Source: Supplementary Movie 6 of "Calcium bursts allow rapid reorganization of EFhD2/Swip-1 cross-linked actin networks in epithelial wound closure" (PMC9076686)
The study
The authors ask how EFhD2/Swip-1, an actin-binding protein with calcium-binding EF-hands, acts on actin filaments and on cell migration and wound closure, using Drosophila, mouse melanoma cells and purified proteins.

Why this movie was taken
It is part of the purified-protein tests; there are no cells. Rabbit muscle actin monomers, 10% labelled with ATTO488 (shown in grey), polymerise in a flow chamber with 1.0 µM unlabelled human EFhD2 and are filmed by TIRF microscopy, which shows filaments close to the glass. Only actin is visible. Left panel: no calcium (-Ca2+, EGTA in the buffer), 0.75 µM actin. Right panel: with calcium (+Ca2+, 1 mM CaCl2), 1.5 µM actin; more actin was used because it assembles more slowly with calcium. The labels print "µm" for µM. There is no panel without EFhD2. The clock (min:sec) runs from 00:00 to 19:30, about 9 s per movie frame if evenly spaced. Scale bar 15 µm.

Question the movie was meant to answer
How are growing actin filaments arranged over time with this concentration of human EFhD2, and does calcium make a difference?

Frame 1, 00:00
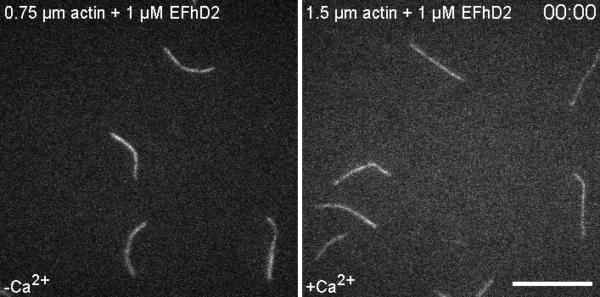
Purified actin is assembling here, with no cell to organise it. ATP-actin monomers first form a nucleus, which is the slow step, and then add to both filament ends, much faster at the barbed end than at the pointed end. EFhD2 is unlabelled, so its action has to be read from how the actin behaves. Earlier work describes EFhD2 and its fly relative Swip-1 as filament binders that can cross-link actin, with EF-hands that bind calcium. If EFhD2 cross-links here, filaments that meet should align and stay together as brighter bundles; if not, they should simply cross. The test is whether calcium changes that outcome, although the two panels also differ in actin concentration and neither has an EFhD2-free control.

At clock zero both reactions are already elongating, with a few well-separated filaments roughly 7 to 12 µm long, or several thousand subunits each, so assembly must have begun earlier. Most are thin, dim and gently curved, as expected for single filaments, which thermal motion bends over about this length. In the close-up, one calcium-free filament is brighter toward one end; that could be early pairing, but lying closer to the glass would look the same. Neither panel shows a clear bundle, and filaments have barely had partners to meet. The higher haze with calcium fits its larger labelled monomer pool.

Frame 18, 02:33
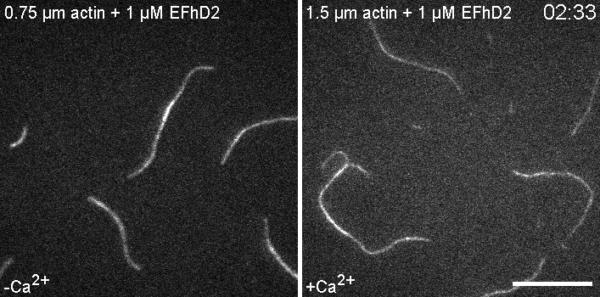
Filaments that meet now stick and align, in both conditions, by two routes. Without calcium, two filaments grew only at their facing ends, by roughly 2.5 µm per minute, so these ends are probably barbed. They touched at about 01:21; by 01:39 their overlap was distinctly brighter, and by 02:33 it was about 5 µm long, with a single thin filament leaving each end. The outer ends hardly moved, so each tip probably kept elongating along its partner. That makes the pair antiparallel and implies that EFhD2 can link opposite polarities.

With calcium, two neighbours touched at about 00:09 and a third joined by 00:36, forming a fork. Its shared stretch then lengthened and brightened while a free arm shortened from 02:06 to 02:33. That is zippering, probably as EFhD2 molecules bridge filaments one after another. So calcium neither prevents pairing nor is needed for it, although earlier assays found that human EFhD2 loses bundling activity without calcium (PMC5156911). Crowding by a buffer polymer, often used in such assays, could also hold filaments together.

Unpaired filaments elongate too: one went from roughly 12 to 18 µm without calcium, another from about 11 to 23 µm with it. The doubled actin could explain that difference.

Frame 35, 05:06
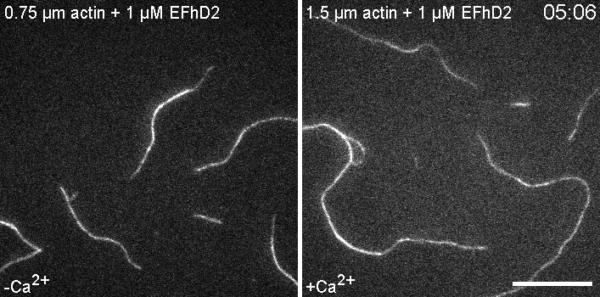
Barbed-end growth is now lengthening the bundles, and filaments that pair stay paired. In the calcium-free pair the bright overlap grew steadily from about 5 to 13 µm while the whole structure stayed about 29 µm long. Sliding would have drawn the outer ends together, so the two inner tips are still elongating past each other. A nearby single filament supports this: one end stayed put while the other gained roughly 5 µm.

With calcium, an arm of the forked bundle met a filament reaching in from beside it, and the two lay aligned as a bright stretch between 02:42 and 03:00, too fast for elongation, so this is alignment and zippering. The bundle's free end advanced about 11 µm, or roughly 4 µm per minute. Its thin side arm bent back by 04:39 and remains looped against the bundle. Two other filaments lay side by side near their ends at 04:21 and had closed into one continuous line by 04:39; because their ends had already passed each other, this is a short aligned overlap rather than end-to-end annealing. Without calcium, two more tips have just met at a sharp corner, too recently to call bundling.

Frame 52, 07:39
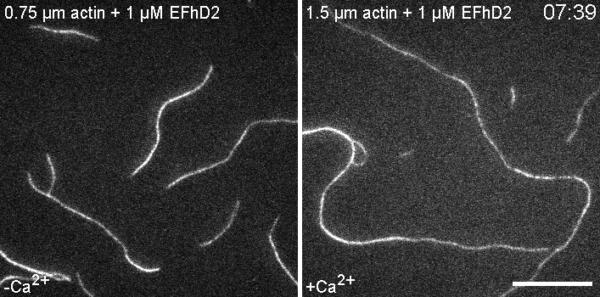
EFhD2-linked filaments keep growing at exposed barbed ends, so pairs become longer and more complete without their ends being capped. In the calcium-free pair, the bright overlap has spread from about 13 µm to nearly all of its 29 µm while the outer ends stayed put, which strengthens the antiparallel reading. Nearby, a short filament has emerged beside another's tip, and both arms of this fork have lengthened outward. If both grow by their barbed ends, they point the same way, so cross-linking probably tolerates either polarity. A short filament also seems to join this structure's far end near 06:00 to 06:18, leaving a brighter stretch. The tips at the sharp corner parted and met again several times before the corner folded shut, so first contacts can fail before bundling takes hold.

With calcium, two more tips touched at 05:42, came apart, and rejoined for good by 06:09. A brighter stretch then spread several micrometres from that meeting point, so one tip is elongating along its new partner rather than annealing end to end. A second tip in the same line advances in the same direction around its partner, as parallel filaments would. Both move at about 4 to 5 µm per minute. The long bundle's end advanced about 13 µm, reaching a neighbour only now. A calcium-free single filament gained about 6 µm; doubled actin could explain the difference.

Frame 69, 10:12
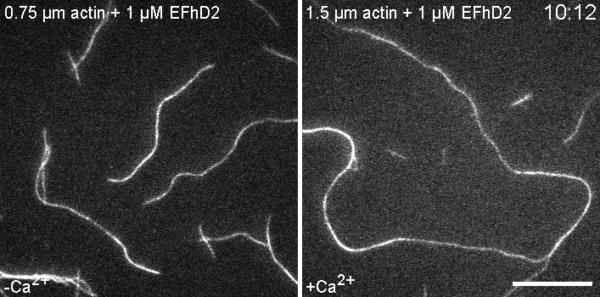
EFhD2 now seems to do two jobs: it zips filaments into bundles where they can align, and it holds them at steep angles where they cannot yet. Without calcium, the two arms of the fork bent together between 09:00 and 09:18 and caught near their tips, enclosing a loop that has since narrowed as the arms come side by side. Because both arms had lengthened outward, this pairing is probably parallel. Two short filaments arrived at the ends of longer ones around 09:00 and now cross them. One of these longer filaments has also attached its other end to a neighbour, making a small network; the changing crossing angles suggest flexible joints. The antiparallel pair's lower end advanced about 5 µm, perhaps one barbed end outgrowing its partner.

With calcium, the looped side arm has folded almost completely onto its bundle. The bundle that reached its neighbour now follows it, and their shared stretch looks brighter, so end growth probably continues along that filament. Calcium still does not block bundling.

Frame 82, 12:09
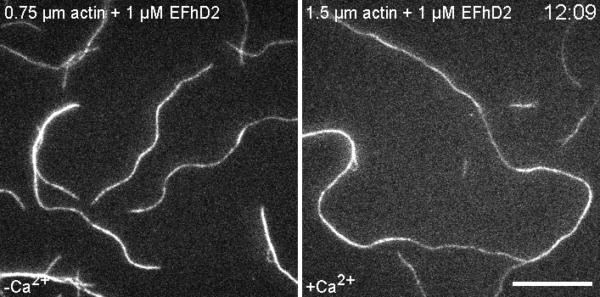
Steep EFhD2-dependent contacts now act as starting points for bundling, and bundles recruit further filaments. Without calcium, the bridging filament swung round its attachment after 10:12, folded through a hairpin and lay along its neighbour by about 11:51, leaving one bright bundle with a small loop. This strengthens the flexible-joint idea: a hinged contact holds partners close until thermal bending aligns them.

The forked pair also closed by 10:48, leaving its two tips splayed. Around 11:33 a third filament caught there. It was already long, so it probably diffused in; between 11:51 and 12:09 the bright shared stretch went from roughly 7 to 14 µm, far too fast for elongation, so this is true zippering. Its unbound tail still splays out. Other new arrivals build small crossed networks, not yet aligned.

With calcium, the long bundle persists but forms no clear new partnership. Few filaments have met it, and one growing or drifting in from below has not yet touched, so this is not evidence of inhibition.

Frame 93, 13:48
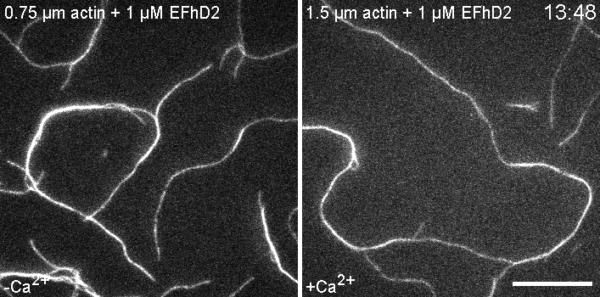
Bundles now knit into a larger calcium-free network. The left bundle's far end reached about 12 µm further between 12:09 and 12:27, too fast for monomer addition, so it probably swung down into the thin illuminated layer or unfolded. By 12:45 its splayed tip had caught the side of a neighbouring long filament or pair, whose lower end in turn reached the left bundle's lower arm by about 13:03. Both junctions still hold at 13:48, closing a mesh roughly 20 to 25 µm across. EFhD2 probably locks such end-to-side contacts, while the left bundle's loose tail has mostly aligned along its partner. A nearby free filament end advanced about 4 µm, so elongation continues.

With calcium, the established bundle also thickens without catching anything new: a brighter stretch advanced several micrometres around its curved end, as if a bound tip is elongating along its partner. The filament approaching from below seemed to touch the long bundle at 12:27 and again at 12:45, but lay clear of it from 13:03 until it met it again at 13:48. Some encounters therefore fail, perhaps with too few cross-links, or the filaments crossed at different heights. One case cannot show that calcium weakens binding.

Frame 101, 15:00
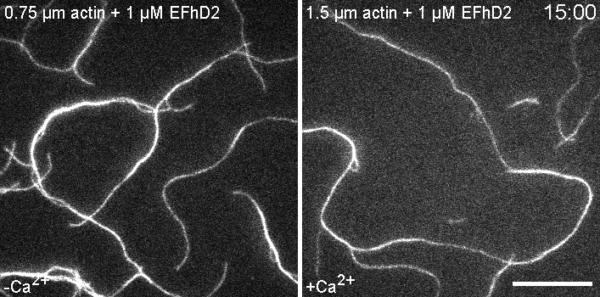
Contacts now spread the calcium-free mesh outward while its older joints hold. At 13:57 the mesh's upper filament spanned a gap of roughly 6 µm to the small crossed network, far too quickly for elongation; a short arm of that network had bent toward it at 13:48 and probably caught its tip. A curved filament appeared on this bridge by 14:06, probably by diffusion; its junction later shifted toward the mesh while its free arm shortened, consistent with EFhD2 zippering it on. The left bundle's lower end also caught another filament by 14:06, and its loose tail caught the mesh corner. Small gaps inside this bundle show that bridging is incomplete. One end has grown about 3 µm past its junction, so cross-linking does not stop elongation.

With calcium, two growing tips met around 14:24 to 14:33 and remain joined in a V. The filament from below stayed in or near contact with the long bundle until 14:33, lay clear of it at 14:42, and was held again by its tip from 14:51. Single end contacts can therefore still be lost and remade here, probably because a tip offers few sites for cross-links, whereas no aligned stretch has come apart.

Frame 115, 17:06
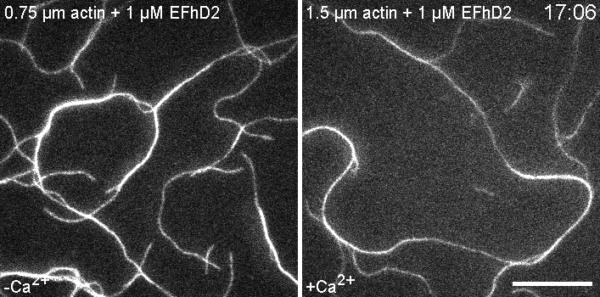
Ends keep elongating beyond EFhD2-held junctions while these junctions recruit more filaments. In the calcium-free mesh, a side arm inside the loop lengthened steadily from about 6 to 11 µm, and the tail past the lower corner from about 4 to 9 µm, so cross-links upstream do not stop barbed-end growth. This tail lay along the neighbouring bundle at 16:03 but had swung away by 16:12, so a single alignment need not lock. Inside the mesh's right-hand bundle, a second tip advanced roughly 6 µm in the same direction as that tail, suggesting parallel partners. The curved filament on the bridge had zipped down completely by 15:36. New filaments caught the mesh's outer side by 16:03 and bridged the single filament to the upper network by 17:06, probably after diffusing into view.

With calcium, recruitment has caught up. One tip of the V grew on and met the long bundle by about 16:21. Another filament joined the bundle's upper stretch, and its fork moved about 5 µm as the shared part brightened, as zippering predicts. A new filament reached the bundle's left side from below, crossed it by 16:39 and now runs along it for a short stretch. The older filament from below is still held only by its tip and arches clear of the bundle, so calcium permits both alignment and plain end contacts.

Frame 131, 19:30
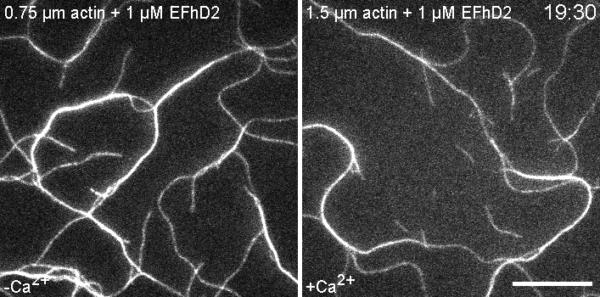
EFhD2-held networks go on growing by two routes, elongation past junctions and capture of new filaments, in both conditions. Without calcium, the loop's side arm grew from about 11 to 16 µm and the corner tail from about 9 to at least 13 µm, seeming to reach the lowest bundle by the end. A filament that had met the left bundle emerged beyond it by 17:33 and extended to about 7 µm. The right-hand bundle's free end joined the central network by 17:33 and stayed there. The mesh bundle's inner tip still flips between lying along its partner and sticking out, so alignment remains reversible at ends.

With calcium, a long filament, probably diffusing in, caught the bright bundle at one end by 18:18 and at the other by 19:03 to 19:12, leaving a loop that narrows like a closing zipper. A drifting short filament was also caught. Elsewhere a short tethered filament was linked to the bundle around 18:00 to 18:18 and again at 18:45 to 18:54, but was apart from it by 19:12, so end contacts remain reversible with calcium too.

Together, these frames show bundling and meshwork with or without calcium; unequal actin and no EFhD2-free panel prevent comparing strength or excluding crowding.

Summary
ATP-actin monomers extend filaments mainly at their barbed ends, and thermal motion brings the filaments together. Contacts then often persist, probably because unlabelled EFhD2 bridges neighbouring filaments. At 00:00 both reactions held thin, separate, already growing filaments. By 02:33 filaments had paired in both, and by 05:06 bright pairs were lengthening. Without calcium, one pair's overlap spread to nearly its full length by 07:39. From 09:00 filaments also stuck at steep angles; some of these joints then hinged, folded and zipped shut (10:12 to 12:09), fastest between 11:51 and 12:09. By 13:03 bundles had closed a mesh, which captured further filaments and kept growing past its junctions until 19:30. With calcium, a bundle formed early, aligned with another filament by 03:00 and zipped up its side arm. By about 08:00 it had joined a long line of overlapping filaments, whose overlaps spread as bound tips grew along their partners. It caught little else until about 14:00, then gained branches, and a filament bound at two places by 19:12. The calcium-free network ended denser in this field, despite half the actin.

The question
The movie answers the question partly. In the presence of 1 µM EFhD2, growing filaments become long, curved bundles joined into a loose meshwork, clearest by comparing 00:00 with 12:09, 15:00 and 19:30. Calcium does not abolish this: pairing is visible by 02:33 to 05:06, and bundles with branches at 19:30. Nor is calcium required, unlike in earlier assays where human EFhD2 lost bundling activity without it (PMC5156911). The calcium-free field looks more cross-linked from 15:00, but one field per condition, unequal actin and chance encounters prevent a ranking. This movie has no EFhD2-free panel. In the study's companion movies of actin alone, at the same two actin and calcium conditions, filaments crossed, lay side by side and often parted again without zipping into lasting bundles. That supports EFhD2 as the cause, although those movies are shorter and become crowded near their end. The movie also cannot show where EFhD2 sits or how much is bound.

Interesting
First, filaments probably bundle in either orientation. One calcium-free pair met by its two growing ends and then lengthened its overlap with stationary outer ends (00:00 to 07:39), as antiparallel filaments would, while fork arms that grew outward later paired. With calcium, two tips in one line advanced the same way along partners. Confidence is moderate to good for the antiparallel pair; two-colour labelling of barbed ends would test it.

Second, steep contacts behave as hinges that can mature into bundles, yet end contacts still come and go in both conditions (without calcium 05:15 to 05:42 and 16:03 to 16:12; with calcium 12:45 to 13:03, 14:42 and after 18:54). Many weak, flexible links could give lasting but remodelable networks. The behaviour is clear, its cause less so; single-molecule imaging of labelled EFhD2, with dimerisation mutants and a crowding-only control, would test it.

Third, calcium-free ends beyond junctions grew about 2 µm per minute, much like free filaments early on, so cross-linking probably neither caps ends nor exhausts monomers. With calcium and doubled actin, tips bound along partners grew at about 3 to 5 µm per minute, close to free ends there. A filament in the companion actin-only movie without calcium grew faster by that movie's clock, so a general slowing by EFhD2 cannot be excluded. By contrast, with calcium a short filament grew only from about 4 to 6 µm between 05:06 and 14:33, roughly a tenth of the rate of its neighbours. Its barbed end may be capped or blocked by the surface, leaving the slow pointed end; confidence is low. Measuring many ends across EFhD2 doses, at equal actin, would help.

